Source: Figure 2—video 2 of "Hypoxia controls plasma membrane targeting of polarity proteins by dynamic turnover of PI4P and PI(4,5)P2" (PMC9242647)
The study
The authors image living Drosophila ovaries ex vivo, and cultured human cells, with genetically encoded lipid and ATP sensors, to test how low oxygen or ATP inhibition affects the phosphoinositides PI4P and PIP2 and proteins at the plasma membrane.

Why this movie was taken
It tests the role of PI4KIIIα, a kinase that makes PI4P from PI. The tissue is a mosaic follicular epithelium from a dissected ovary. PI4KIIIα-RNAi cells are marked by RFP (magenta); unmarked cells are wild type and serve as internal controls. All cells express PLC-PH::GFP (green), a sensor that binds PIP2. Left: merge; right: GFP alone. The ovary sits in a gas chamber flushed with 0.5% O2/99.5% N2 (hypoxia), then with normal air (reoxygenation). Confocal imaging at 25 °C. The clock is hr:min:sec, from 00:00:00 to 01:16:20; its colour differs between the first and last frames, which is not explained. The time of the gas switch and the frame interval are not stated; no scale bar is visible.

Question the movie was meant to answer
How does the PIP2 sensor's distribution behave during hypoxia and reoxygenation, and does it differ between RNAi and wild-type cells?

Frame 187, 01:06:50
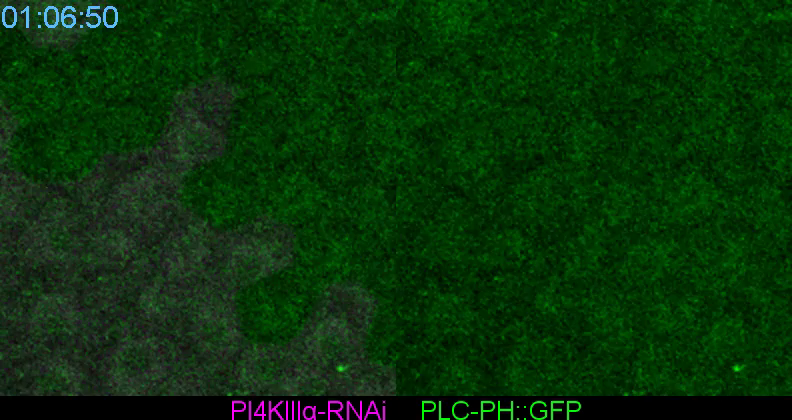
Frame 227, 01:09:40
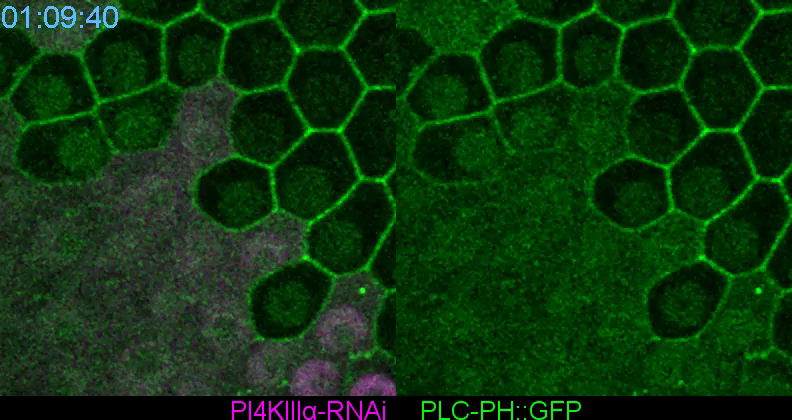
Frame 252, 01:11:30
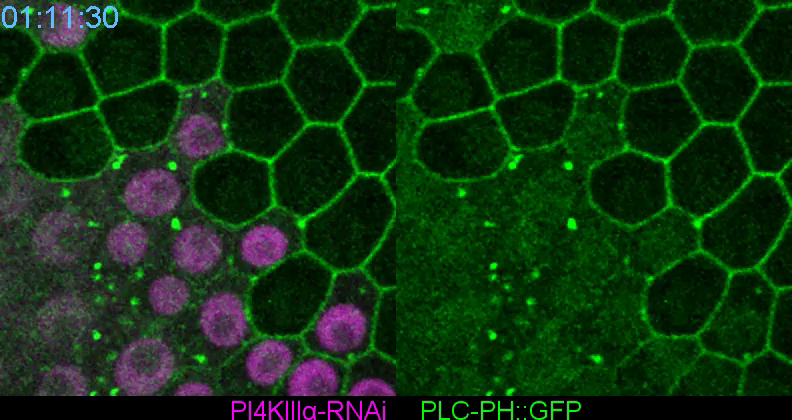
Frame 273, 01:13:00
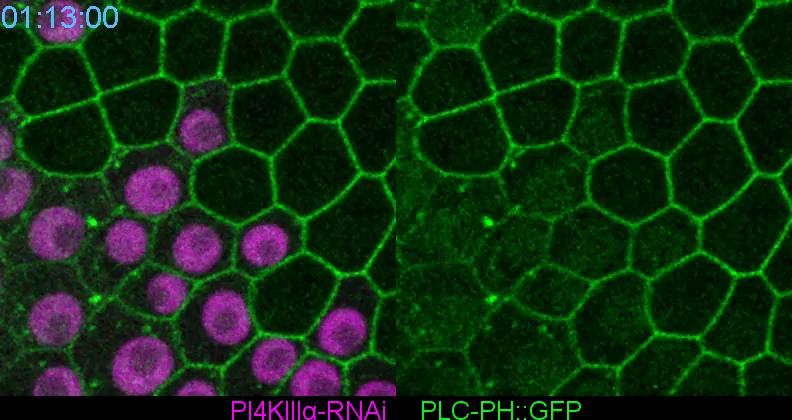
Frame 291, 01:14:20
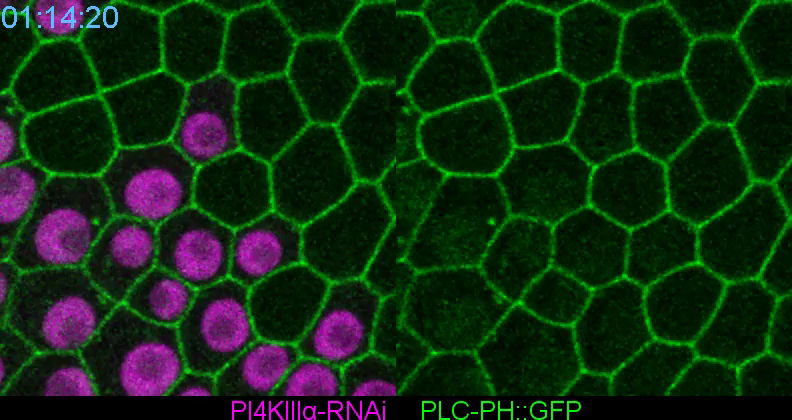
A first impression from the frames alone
Within RNAi cells nuclear import fails before PIP2 and recovers before it, yet adjacent wild-type cells regain PIP2 before RNAi nuclei refill. Seen: RFP leaves RNAi nuclei from about 8 minutes, long before border loss at about 20 minutes, and re-enters one to two minutes before that cell's outline returns. Wild-type cells touching the clone already have outlines while the adjacent RNAi nuclei are still empty. Established: classical import depends on RanGTP and so on cellular energy. Inference: import returning before borders fits a PI4P supply bottleneck. The delay relative to wild-type neighbours leaves another option, that RNAi cells also recover energy later, or that visible RFP accumulation is simply slow. If energy recovery itself is delayed, the PIP2 delay cannot all be assigned to lost PI4P synthesis.

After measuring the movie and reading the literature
Nuclei refill before the membrane lipid returns
When oxygen returns in this movie, all 11 measurable cells short of a lipid kinase begin drawing a red marker back into the nucleus before a lipid sensor returns to their borders, but normal neighbours are ahead of both, so a slower return of energy in the altered cells is not ruled out.

The deciding tests are missing: no mosaic carries an ATP sensor, and no wild-type nucleus carries RFP. The timing below is seen; its cause is untested.

Oxygen-starved cells lose both their border PIP2 signal and their ability to hold a red marker in the nucleus. Only PI4KIIIa-RNAi cells carry that marker, so their nuclei give an accidental second readout.

In hypoxia, nuclear RFP halves at 13.9 min and RNAi borders at 28.9 min, while RFP accumulates in the cytoplasm. After air returns, import precedes the same cell's border in 11 of 11 cells at 10% and 25% of final amplitude, but 9 of 11 at 50%. At 10% the order holds in 34/36 ttc7-RNAi cells, 28/38 PI4KIIIa-RNAi cells with Lgl, and only 15/22 rbo-RNAi cells, falling to 9/22 at 50%. The 3KD movie gave 9/9 with poor segmentation. Nor is early nuclear emptying universal: in the Lgl movie nuclei still look enriched at 24 min, when borders are gone.

Wild-type neighbours recover first. Import at 25% is later than the nearest wild-type border half-time in 11/11 cells; at 10%, in 9/11, with one tie and one earlier. Recovery sweeps right to left, and position explains 89% of wild-type timing. Corrected for this front, RNAi import trails wild-type borders by 1.1-1.7 min and RNAi borders trail by 2.0-2.7 min.

How much of the PIP2 delay is energetic? In this movie, about 57% of the border delay at 10-25% has passed before import reaches the same threshold. Elsewhere, import lag is near zero in ttc7, 0.25-1.2 min with Lgl, and 0.3-4.1 min in rbo. That spread does not exclude a genotype-dependent energy delay. Against it, ttc7 borders are 0.8-0.9 min late with almost no import lag, and the authors report that wortmannin does not delay ATP in HEK293 cells. One PI4K-2KD still, from a genotype with normal PIP2 recovery, shows partly filled nuclei within restored outlines, so slow filling alone can mimic a lag.

I favour a shared energy front, slow nuclear filling and an added PI4P-supply delay, at 0.55; a substantial energy delay in RNAi cells gets 0.3. The first reader's caution stands.

The paper plots delayed PIP2 recovery and shows RFP moving; I found no discussion of that movement in the passages read. Figures 1, 3, 4, 5 and 7 were not opened. Import failing without energy is established knowledge. What is new is the measured order, of modest interest.

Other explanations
1. RNAi cells also regain energy later, explaining a substantial part of the PIP2 delay. For: import lags 1.1-1.7 min in the main movie, about 57% of the border delay at 10-25%. Against: near-zero lag in ttc7, about 0.25-0.6 min at 10-25% in the second PI4KIIIa-RNAi movie; the wortmannin result. About 0.3.
2. Slow RFP filling, or a higher energy need for import, alone makes wild-type borders look earlier. For: filling from 10 to 50% usually takes 1-3 min; 2KD still. Against: lag is already present at 10%. Part of the preferred reading; filling rate in normoxia is untested.
3. Spatial front mistaken for genotype. For: recovery runs right to left and the clone is left and bottom. Against: lag persists after plane correction and in the 6 cells under 90 px. Partial contributor, about 0.1 as the main cause.
4. Artefact. Repeats, drift and red background were handled and RFP returns to its starting level. About 0.05. Bias from puncta remains, and would shorten the in-cell lead at low thresholds.

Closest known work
PMC9242647 (opened; the only paper opened): same movie; reports the delayed PIP2 recovery in RNAi cells and, in HEK293 cells, ATP recovery not delayed by wortmannin. What is left as new: measured timing of nuclear RFP loss and refilling against PIP2 in the same cells and against wild-type neighbours.
PMC12945098 (not opened; opening seen): nuclear pore responses to energy depletion; no lipid timing in what was shown.
PMC6351833 and PMC1215477 (not opened; openings): Ran gradient controls nuclear transport.
That energy depletion reversibly stops Ran-dependent import is established knowledge, not something I tested or opened. The searches found no paper comparing import and PIP2 timing in one cell; they cover titles and abstracts only.

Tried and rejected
Fixed-pixel border index failed in wild type from residual drift; replaced by a peak search across each border. Script errors were fixed. Mixed thresholds (10% import v 50% wild-type border) gave an import lag of zero in the main movie, -0.85 min in ttc7 and +1.67 in 3KD; dropped in favour of equal thresholds. The 3KD wave fit failed (R2 0.11, over-segmented cells). P4M was not quantified because of bright puncta and dim borders. My first draft gave the PI4P-supply reading 0.75 and said most of the delay was not energetic; the 57% figure and the spread across movies do not support that, so it was lowered.

